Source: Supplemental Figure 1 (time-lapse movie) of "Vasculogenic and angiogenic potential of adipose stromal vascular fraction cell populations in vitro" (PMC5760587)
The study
The authors isolate the stromal vascular fraction (SVF) from rat epididymal fat or human lipoaspirate by collagenase digestion. SVF is a mixed population including endothelial cells, pericytes, smooth muscle cells, stem cells, immune and other stromal cells. They plate it on different extracellular matrices and follow it for days to see how it behaves, with and without inhibitors.

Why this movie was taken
It is the time-lapse record of freshly isolated rat SVF on Matrigel; the caption mentions no inhibitor. Single-panel phase contrast, no fluorescent marker, so cell types cannot be told apart by label. Per the methods: 1.6 × 10^5 cells per well of a 48-well plate on growth factor-reduced Matrigel, left overnight to adhere, medium changed, then imaged at 37°C and 5% CO2 with a ×4 objective every 15 min; medium changed every other day. The caption gives 112 h; 492 frames at 15 min would be about 123 h, so exact timing is unsure. No clock or scale bar is visible in the frames supplied.

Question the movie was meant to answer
How do the position, shape and arrangement of freshly isolated SVF cells change, if at all, over several days on Matrigel?

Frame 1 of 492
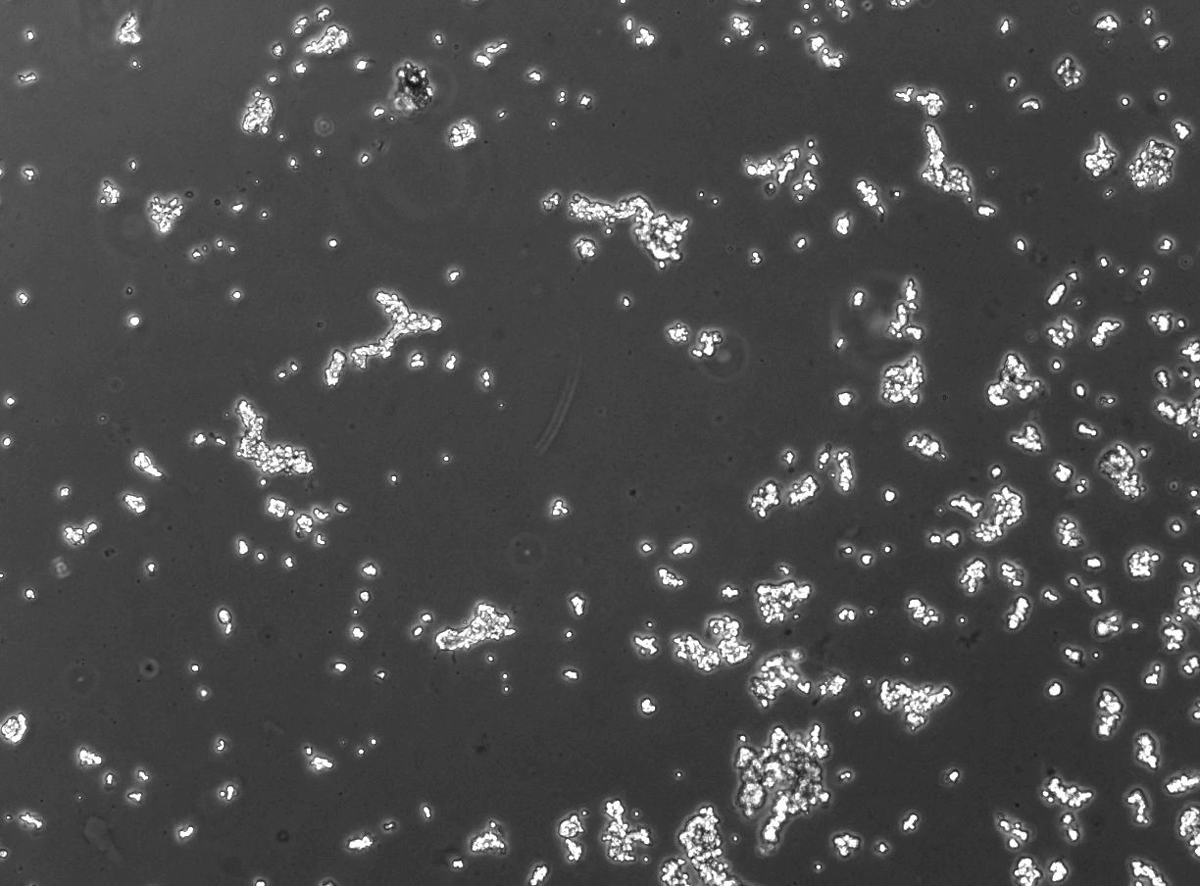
The stromal vascular fraction is what remains of fat once collagenase has freed it from its adipocytes: endothelial cells, pericytes, smooth muscle, stem/stromal and immune cells, unlabelled here and so indistinguishable. In fat, endothelial cells form capillary tubes wrapped by pericytes, held by cadherin junctions and a shared basement membrane. Digestion breaks those contacts. Matrigel, rich in laminin and collagen IV, offers a basement membrane-like surface again, soft enough for cells to pull on. In established endothelial lines, integrin adhesion and actomyosin traction on it produce cords within hours; the movie asks whether this fresh mixture, with few added growth factors, can reorganise over days.

After a night of adhesion, the cells are still compact and rounded, strongly refractile in phase, with no spreading or long processes resolvable at this magnification. They sit as singles, small groups and large irregular clumps, some elongated or branched, with no strands bridging the bare gel between them. The clumps probably combine cells that met while settling with incompletely digested tissue; the branched ones could be microvessel fragments, but shape alone cannot show that. Cells are unevenly seeded, so crowded and sparse regions may behave differently, since neighbours must be within reach to connect.

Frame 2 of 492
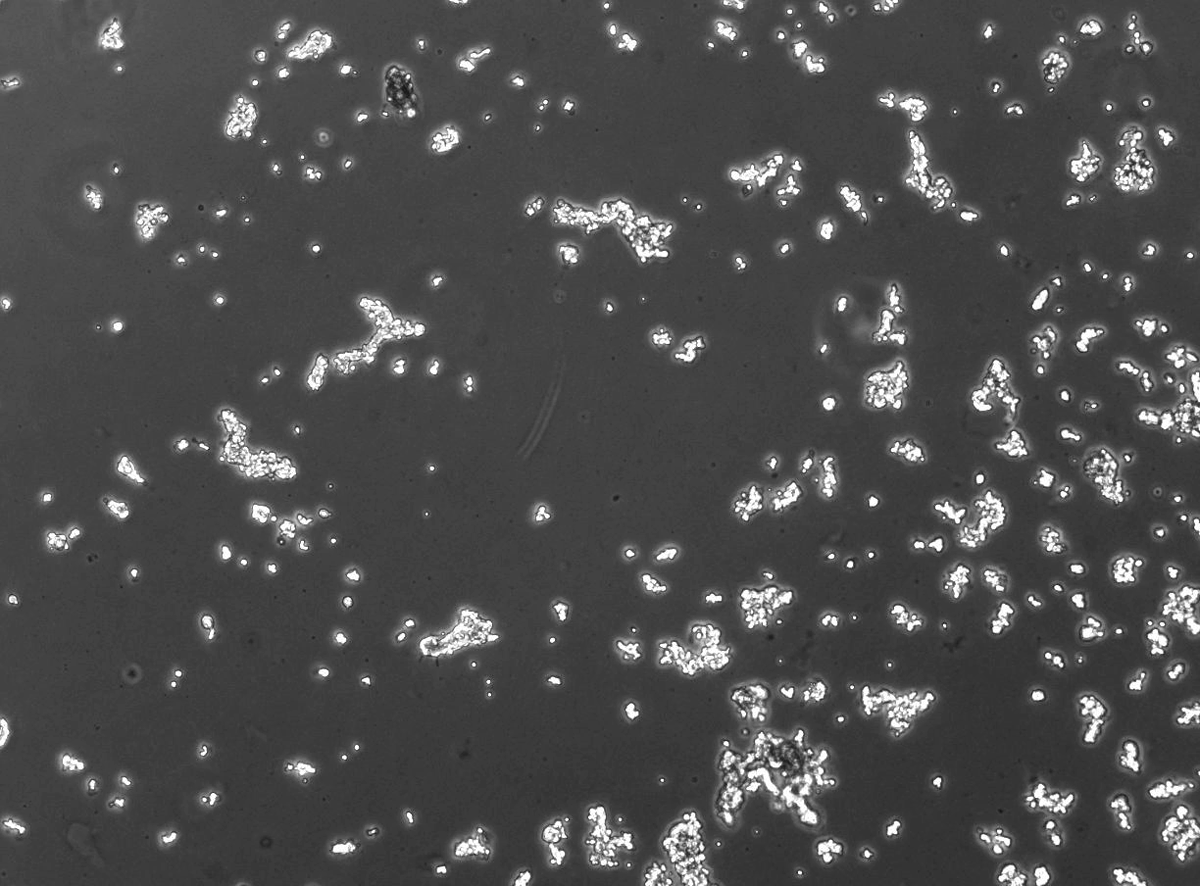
Most of the stromal vascular cells are still held where they attached, and only the thicker aggregates are reorganising. The whole field shifts together, which is stage movement; relative to their neighbours, nearly all single cells and flat groups, including the elongated and branched fragments, keep their places and stay rounded.

The largest clump opens into irregular arms around a denser core, and the clump just above it draws into a smaller, tighter mass. Two adjoining groups nearby close into one. Change this abrupt over one frame, restricted to multilayered clumps, probably reflects loosely held cells settling or being jostled after handling, with some contribution from actomyosin pulling on cell-cell contacts. Two frames cannot separate these.

In the crowded region, a faint thin extension now reaches from one clump toward its neighbour. It could be a first cellular bridge or just a displaced tissue strand; if it is a bridge, it should persist and shorten. There is no general spreading or network yet.

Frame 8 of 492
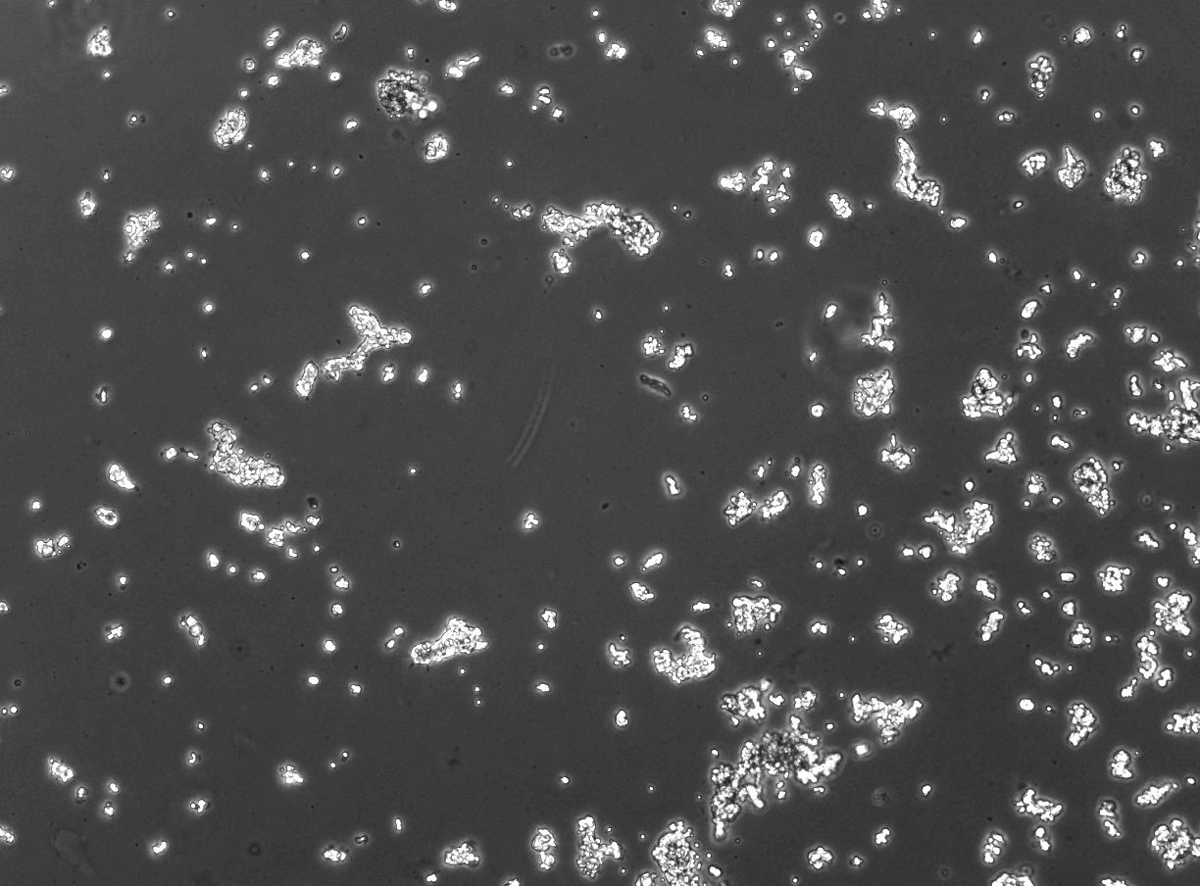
Over this interval, nominally about 1.5 h, the stromal vascular cells rearrange mainly within their aggregates, and cells do not yet spread or link across open gel. Several loose clumps round up or tighten. In the crowded region, one tailed clump pulls into a compact wedge, while the V-shaped clump below it closes the gap to its small side arm. This probably reflects cadherin contacts re-forming after digestion and actomyosin tension drawing cells together, although passive settling could contribute. The largest clump keeps changing outline without consistently shrinking, so compaction is not uniform.

The faint extension I raised as a possible bridge is lost within the first couple of frames, and its two clumps stay separate, so it was not a lasting connection.

Blurred bodies appear briefly, and an elongated fragment and some rounded groups newly appear by the end. Unattached material is therefore still drifting through and perhaps landing. Most single cells remain rounded in place, suggesting little traction on the matrix so far.

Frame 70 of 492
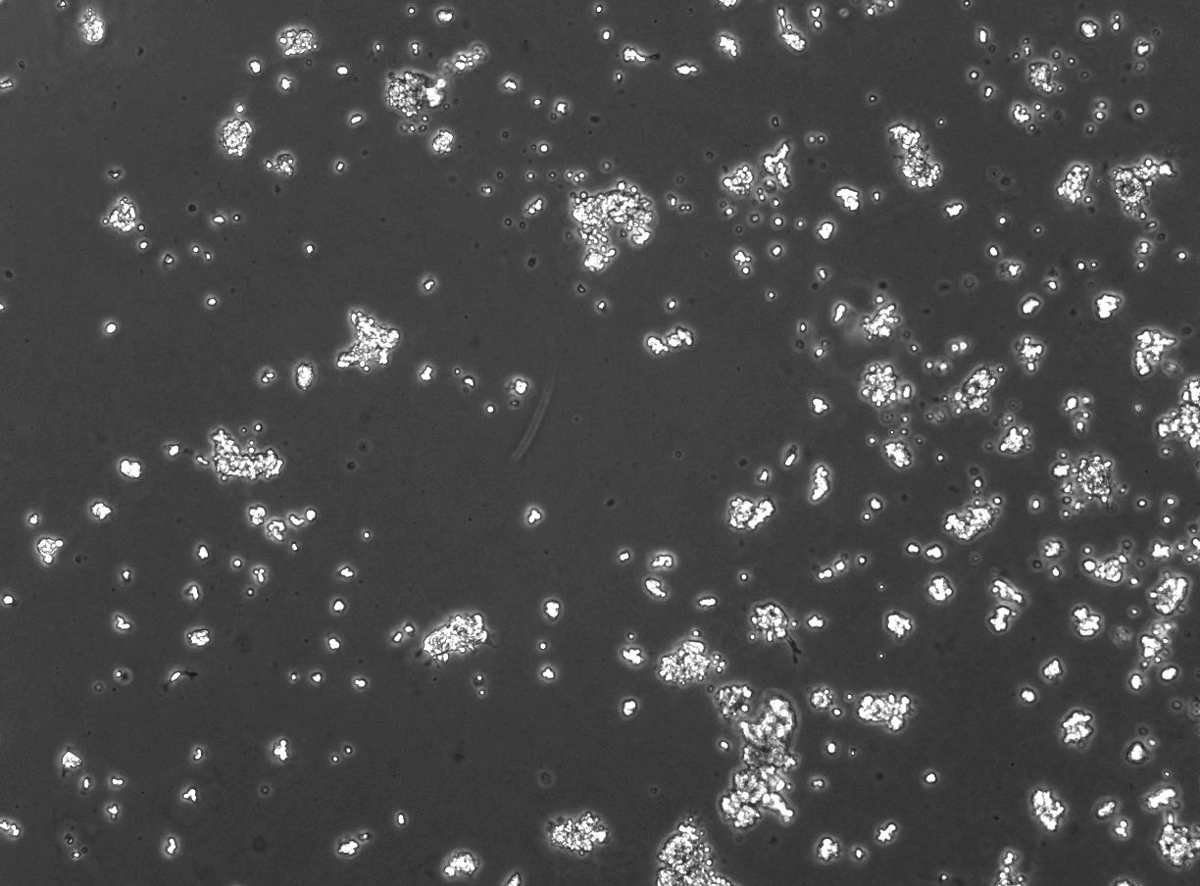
The stromal vascular aggregates gradually contract over a nominal 15 h, and by the end a few cells have begun reaching onto the gel. The Y-shaped fragment draws in its arms, the arched clump folds into a thicker mass, the V- and horseshoe-shaped clumps fill in, and the largest narrows into a column. Such steady shortening favours active cadherin adhesion and actomyosin tension over the passive settling I allowed earlier.

Small round cells also accumulate around several clumps, especially a loosened one in the crowded region. They could be motile immune cells leaving or dying cells being shed; phase contrast cannot distinguish these.

Late on, thin, phase-dark processes emerge from a few clumps and small cells, one of them branched. These cells have probably gained enough integrin grip to flatten and protrude, but whether they are endothelial or stromal is unknown. No network links the clumps yet. The elongated fragment I thought might be landing soon disappeared, so it had not attached.

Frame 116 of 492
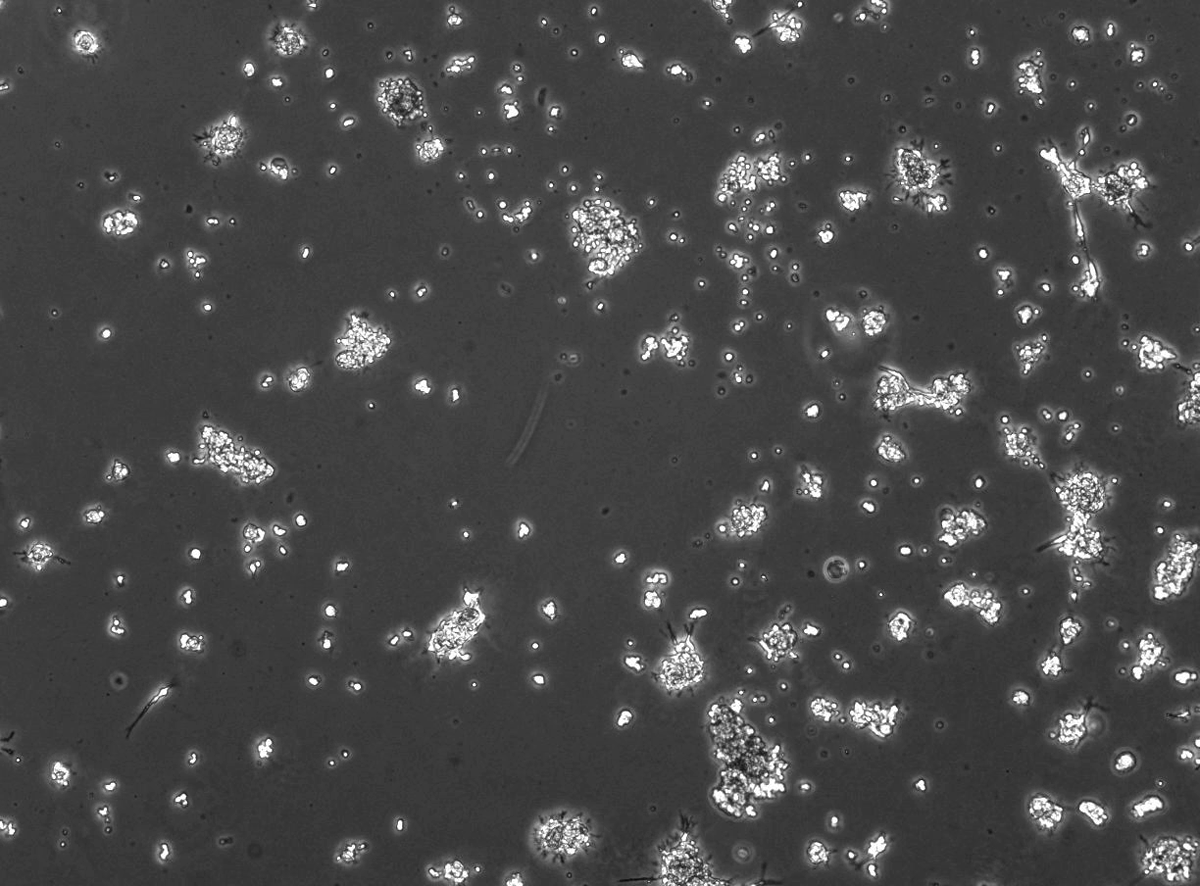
The stromal vascular cells have moved from compaction to invasive outreach, making their first lasting bridges over a nominal 11.5 h. In the crowded region, one clump extends an arm that reaches its neighbour and then narrows into a taut strand. Nearby, the loosened clump and the one below it join through a thin strand, which shortens and thickens as they draw together. Protrusion, contact, then shortening is what actomyosin traction through new cell-cell adhesions would produce, though pulling through the soft gel may also guide or help them. A third, star-shaped cluster has sent a long cord to a smaller group.

Several other clumps now bristle with radial processes, and an isolated cell elongates into a spindle. These could be endothelial sprouts or migrating stromal cells. Some are exploratory: the branched process seen earlier is gone. Links form mainly where neighbours are close; most single cells stay round, and no field-wide network exists.

The loosened clump tightened before bridging, so the small cells around it did not signal its breakdown.

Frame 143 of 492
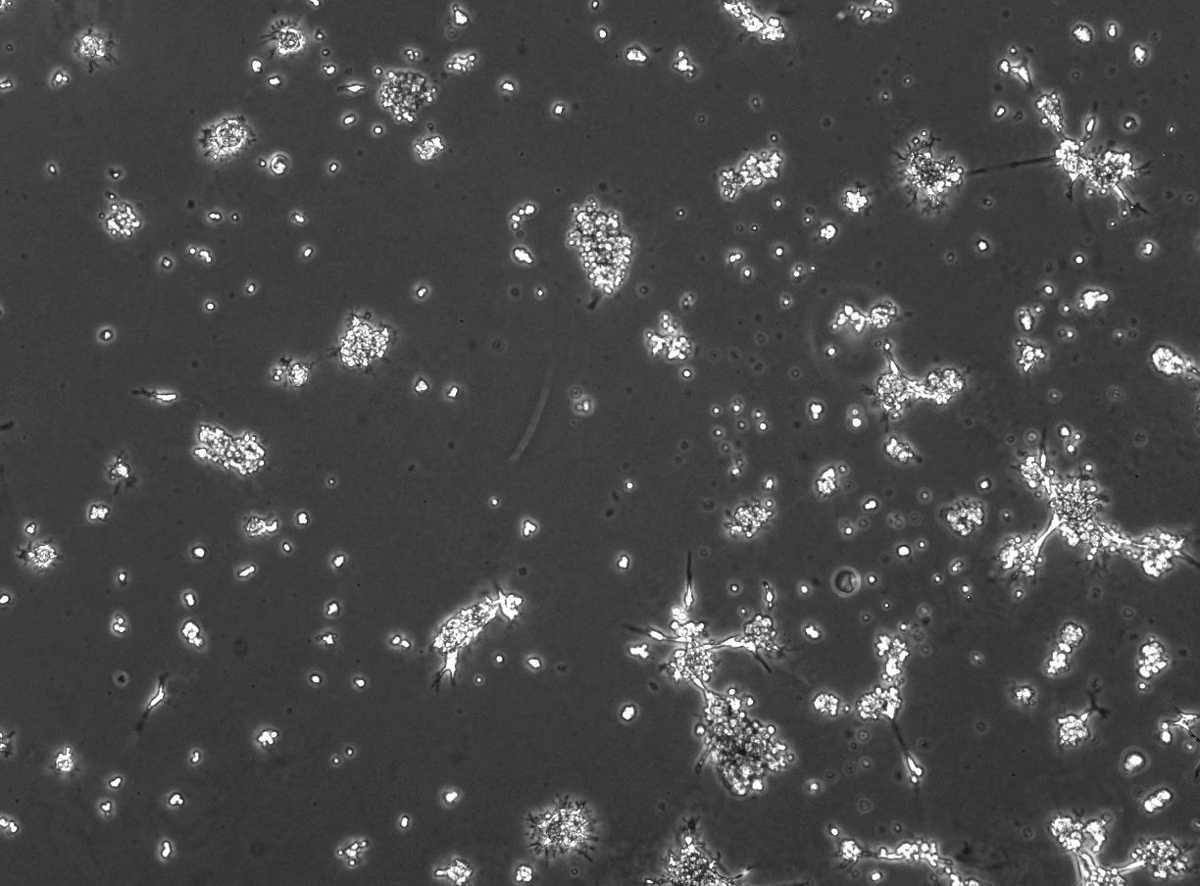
Neighbouring aggregates in the crowded region are now assembling into multi-armed clusters, through protrusion, contact and traction over a nominal 7 h. The joined pair of clumps sends a thin process to a smaller neighbour. On contact the neighbour stretches, the link thickens into a cord, and the neighbour is hauled inward. Rapid thickening suggests cells moving onto the strand; shortening fits actomyosin pulling, with the smaller, less anchored partner yielding. The spiky clump similarly bridges to the largest aggregate and to another neighbour, becoming a hub.

The star-shaped cluster and its spiky neighbour become linked by a long, straight process that persists but has barely shortened. The cluster's earlier cord, which I counted as lasting, was lost within a few frames.

Elsewhere, a clump extends a process and a cell body follows it outward while staying tethered, as in sprouting or stromal migration; identity remains open. Sparse-region clumps also protrude, but mostly stay isolated, supporting a dependence on neighbour distance.

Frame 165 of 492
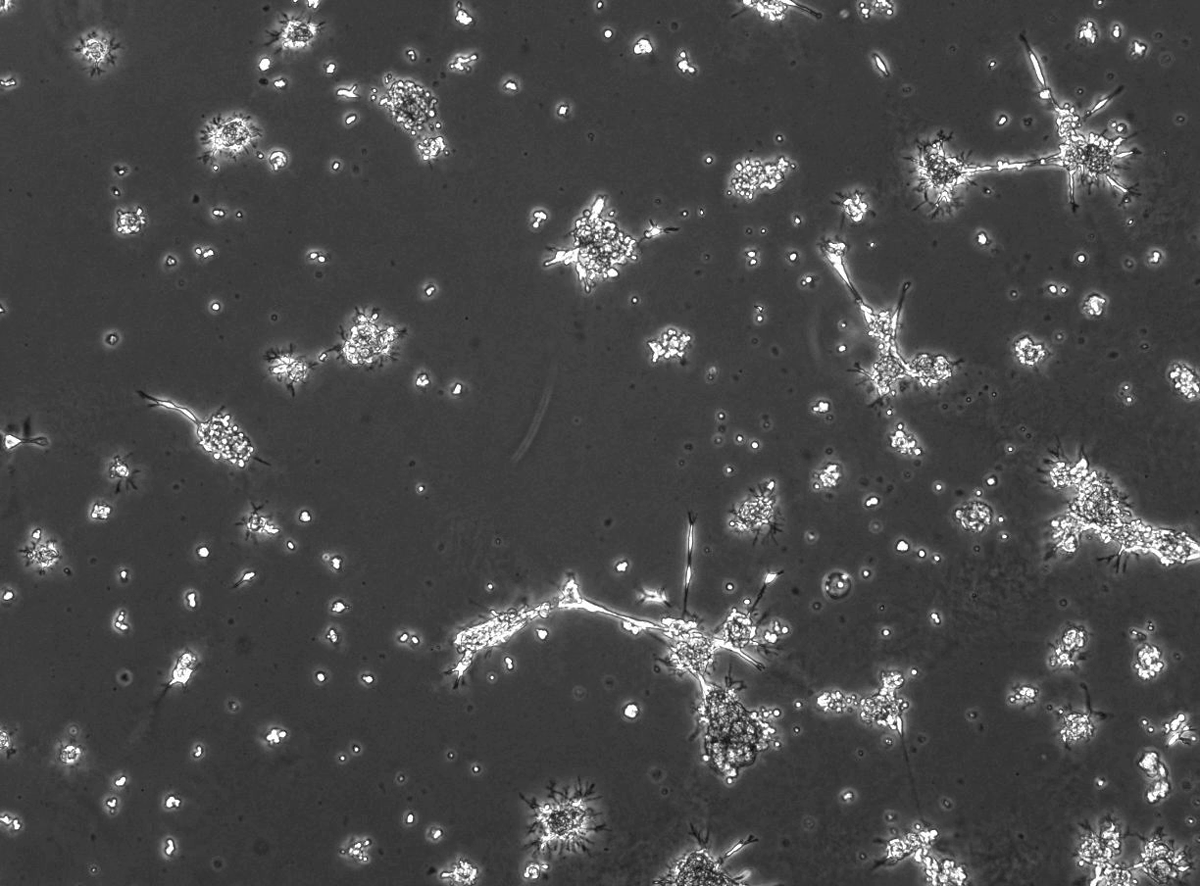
The stromal vascular aggregates now bridge wider gaps and turn thin contacts into multicellular cords over a nominal 5.5 h. The elongated clump and the spiky hub each reach into open gel, then join within about an hour. The span soon carries bright cell bodies and thickens, so cells probably crawl along it. This weakens my emphasis on close neighbours: long protrusions, perhaps guided by tension in the gel, extend the usable range.

The straight process from the star-shaped cluster likewise becomes a cord, again with little shortening, perhaps because both ends are well anchored. Elsewhere traction gathers cells: the largest right-hand cluster absorbs its side arm, and a spindle cell joins a nearby clump.

Not every protrusion lasts. The large central clump extends a stout sprout, retracts it and protrudes elsewhere, while the earlier tethered cell's link reaches another clump but thins to a thread. Linked clusters remain separate islands, and their cell types and any lumens remain unresolved.

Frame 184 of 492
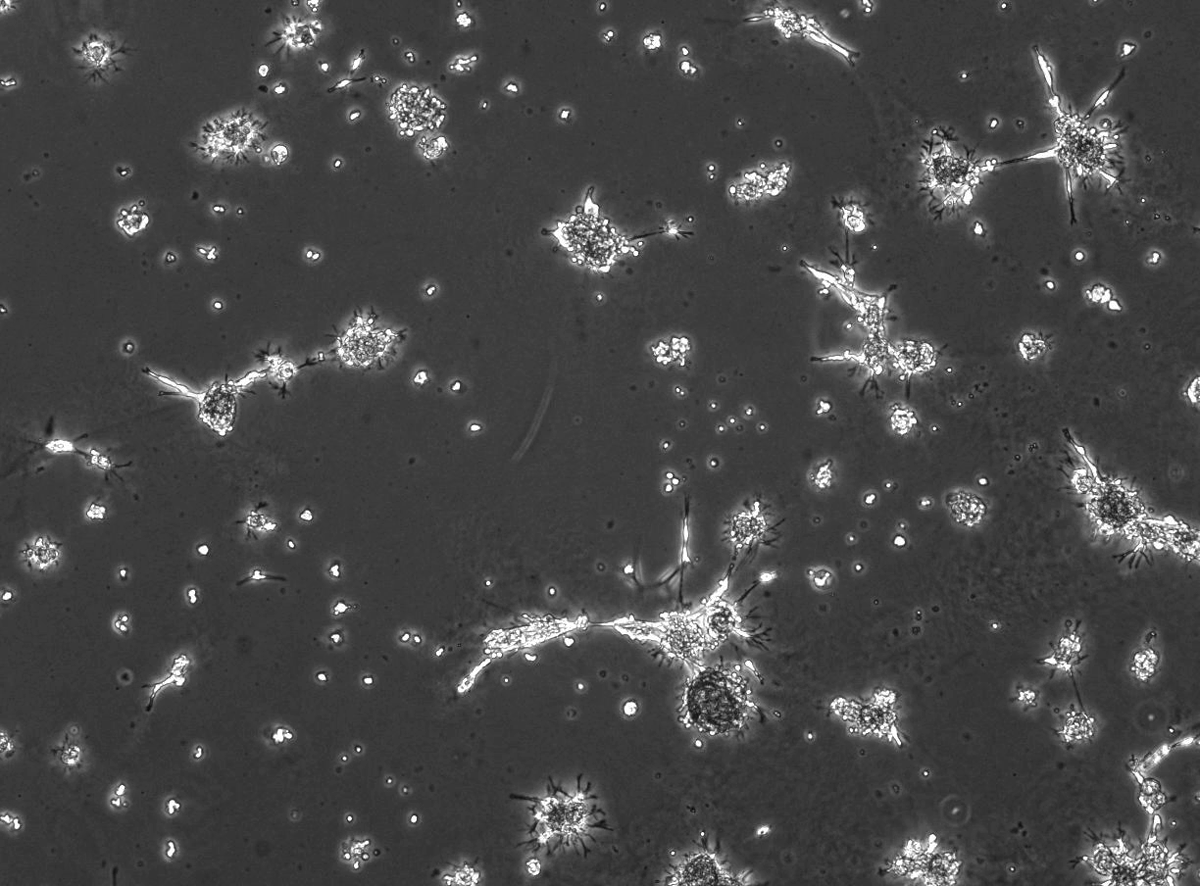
The stromal vascular clusters tighten existing links and make new ones over a nominal 5 h, with cords that remain dynamic. The largest aggregate and a side clump are drawn against the spiky hub and become rounder and denser, while the arched bridge to the elongated clump straightens. Both fit continued actomyosin tension. The hub also grows a new sprout that reaches the spiky clump above it.

In the sparse region, a clump with an outward sprout extends and moves toward a spiky neighbour, joining it and the clump beyond into a three-member chain. Sparse cells can therefore connect too, though more slowly. A cell near the edge crawls inward to another spiky clump, showing that single cells can migrate.

Cell bodies now thin from the middle of the arched bridge and the star-shaped cluster's cord, leaving narrow spans. Cells may be moving toward the ends, or tension may be stretching the middle. The cord I described as thickening was thus not a stable mature structure. The clusters still do not form one continuous network.

